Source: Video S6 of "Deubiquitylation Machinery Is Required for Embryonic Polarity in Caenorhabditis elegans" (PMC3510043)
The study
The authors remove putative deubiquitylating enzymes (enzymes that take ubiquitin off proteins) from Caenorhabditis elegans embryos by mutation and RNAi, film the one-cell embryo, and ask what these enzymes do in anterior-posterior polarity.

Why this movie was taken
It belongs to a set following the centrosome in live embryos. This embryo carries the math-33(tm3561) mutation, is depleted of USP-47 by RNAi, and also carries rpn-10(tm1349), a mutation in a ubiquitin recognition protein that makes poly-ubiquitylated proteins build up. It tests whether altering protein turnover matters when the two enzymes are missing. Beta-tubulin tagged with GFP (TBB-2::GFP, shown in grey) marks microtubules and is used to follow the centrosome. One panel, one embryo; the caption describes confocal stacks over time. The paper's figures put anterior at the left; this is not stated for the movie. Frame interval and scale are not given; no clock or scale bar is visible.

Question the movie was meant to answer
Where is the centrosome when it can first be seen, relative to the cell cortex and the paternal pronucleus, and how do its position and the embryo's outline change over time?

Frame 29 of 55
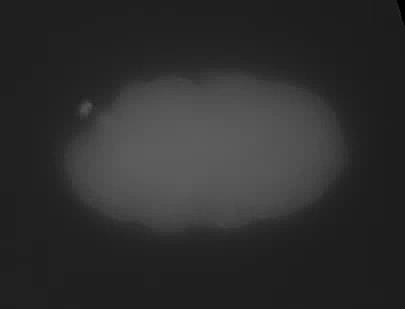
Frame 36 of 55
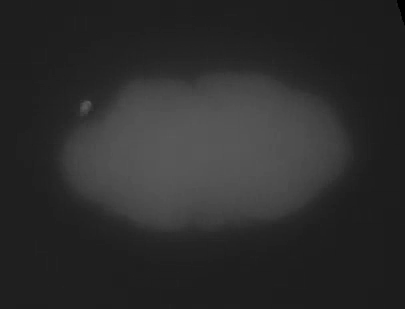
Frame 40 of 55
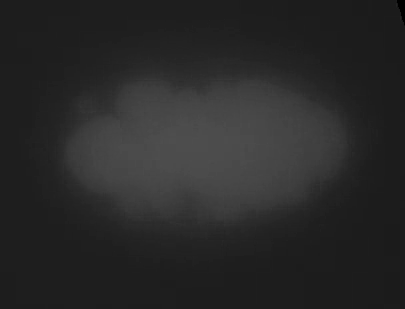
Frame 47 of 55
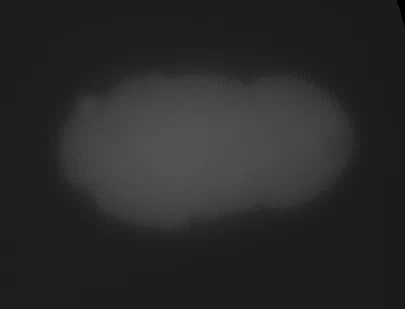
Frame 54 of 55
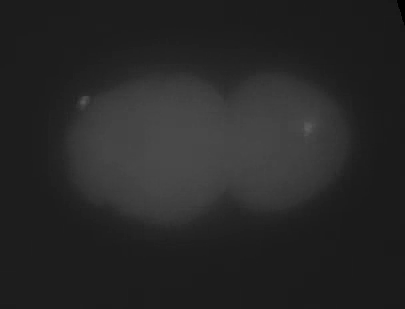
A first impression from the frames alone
A weak cortical TBB-2::GFP spot precedes polarisation, and a strong microtubule focus appears only once the waist is deep. Seen: a tiny spot lies almost on the posterior cortex in frames 41-44 while the outline is still ruffled. The posterior rounds and a waist forms in frames 44-47. A much brighter focus is present only from frame 49, well inside the cell. Inference: a centrosome near the cortex may give its symmetry-breaking cue while nucleating few microtubules, with strong nucleation following later. Known: centrosomal factors such as AIR-1 can cue cortical relaxation without a large aster. This bears directly on whether rpn-10 is compatible with cortical contact when MATH-33 and USP-47 are reduced. Caveats: the spot is lost from view between the two phases, and fading of the cytoplasmic haze could have made it detectable late.

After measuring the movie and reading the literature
Small edge centrosome precedes larger aster, as normal
In this worm embryo a faint microtubule dot at the rear edge is seen shortly before the cell pinches and a stronger star of microtubules is seen inside it, but the one normal control movie shows the same order, and refocusing of the microscope may account for part of the change.

What cannot be tested comes first: with no centriole, myosin or PAR marker and no clock, this movie cannot say whether a microtubule-poor centrosome gives the polarity cue.

The order the first reader described is in the pixels of this one embryo. A compact spot touches the posterior outline in frames 41-44 (contrast 0.09-0.20 of cytoplasm). An interior focus is a trace in frame 48, clear from 49, and about 11% of embryo length deep by 50, as the waist index rises from 0.05 to 0.20. Light in the spot roughly doubles (2.3-2.9 to 4.1-5.6).

Several measurements weaken the strong version. Peak contrast in frame 44 matches or exceeds frame 49, and half-maximum area shows no clear growth. Frames 41-43 are almost one picture. The polar body, a focus marker, blurs in frames 40-47 and returns with the aster, and Methods state refocusing by hand. A sharp or mildly blurred copy of the aster would have been detected in the earlier frames tested, so bleaching alone is unlikely; a strongly defocused copy would have been missed, so focus stays a real rival.

Controls show how usual the pattern is. In the single wild-type movie a small spot hugs the posterior cortex, comes and goes with refocusing, and is followed by two stronger interior foci beside the furrow. S5 follows partly, starting inside the edge. S4 starts on the pronucleus with no cortical spot. Spot light rises in four of four embryos, including S4, where no waist was seen. It is not smooth: wild-type frame 10 nearly equals frame 18 in peak, and S5 dips at frame 37. Growth therefore did not need pseudocleavage in S4; maturation is the simplest cause, but inferred.

The paper already reports centrosomes of this genotype very close to the cortex, as in wild type, and plots 18. I saw no plot of aster growth. The wider idea is in print: one review holds that microtubule loss causes marginal or no delay in symmetry breaking and that AIR-1 is the cue; another stresses that tubulin depletion delays it, coinciding with a smaller aster.

I conclude that this is most likely ordinary centrosome maturation and departure from the cortex, in an embryo that resembles the wild-type control, with part of the apparent jump due to focus. It fits the authors' claim of restored cortical contact and adds little to it.

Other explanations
(a) Focus alone: the aster was already strong at another depth. For: polar body blurs in frames 40-47 and returns with the aster; a 5 px blurred aster would go undetected. Against: frame 44 spot is sharp; the polar body was in focus in 36-39 with no aster; light rises in the 3 other movies too. As sole cause about 15%; as a contributor likely.
(b) Edge spot is not the centrosome. For: about two independent time points at the outline. Against: posterior pole, as in wild type and Fig 7C. About 5%.
(c) Bleaching of haze alone. Against: a sharp or mildly blurred injected aster is detectable in the frames tested. Under 5%.
(d) An rpn-10-specific uncoupling of cue from nucleation. Against: the single wild-type movie shows the same order. About 2%.
These overlap, because (a) can add to the main explanation.

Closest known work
Nearest: PMC3510043 (source, opened): same genotype, cortical centrosome as in wild type, n=18. Left over: only the spot-light time course, which is not distinctive.
PMC7848089 (review, opened): centrosomal AIR-1 is the cue; tubulin RNAi or nocodazole cause only marginal or no delay of symmetry breaking (citing Cowan and Hyman 2004; Sonneville and Gonczy 2004); distant centrosomes can break symmetry. Already states the reader's inference, from direct tests.
PMC3785961 (review, opened): after meiosis the centrosome begins to nucleate microtubules and nears the cortex; it is maturing at symmetry breaking; tubulin RNAi delays symmetry breaking, which coincides with a smaller, late-forming aster (citing Tsai and Ahringer 2007). Same stage, and it favours a microtubule role.
PMC6417861 (opened, passages): maturation recruits AIR-1 then gamma-tubulin; nocodazole did not prevent the posterior PAR-2 domain.
PMC2064787 (Tsai and Ahringer): tried, not available. Primary papers cited through reviews were not read.

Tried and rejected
My earlier wording that the later focus is 'larger in area' is withdrawn: half-max area does not support it. Integrated light with a depth-matched fit failed at the outline (negative) and was replaced by a local-plane fit, itself weaker there. The waist index is noisy on ruffles and missed a visible one-sided furrow in S5. S3 frames 3-6 are saturated in cytoplasm (3-7% of pixels), so their ratios are weak. Bleaching was tested by injection and rejected as sole cause for a sharp or mildly blurred aster only. Videos S1-S2 carry myosin and were not opened.

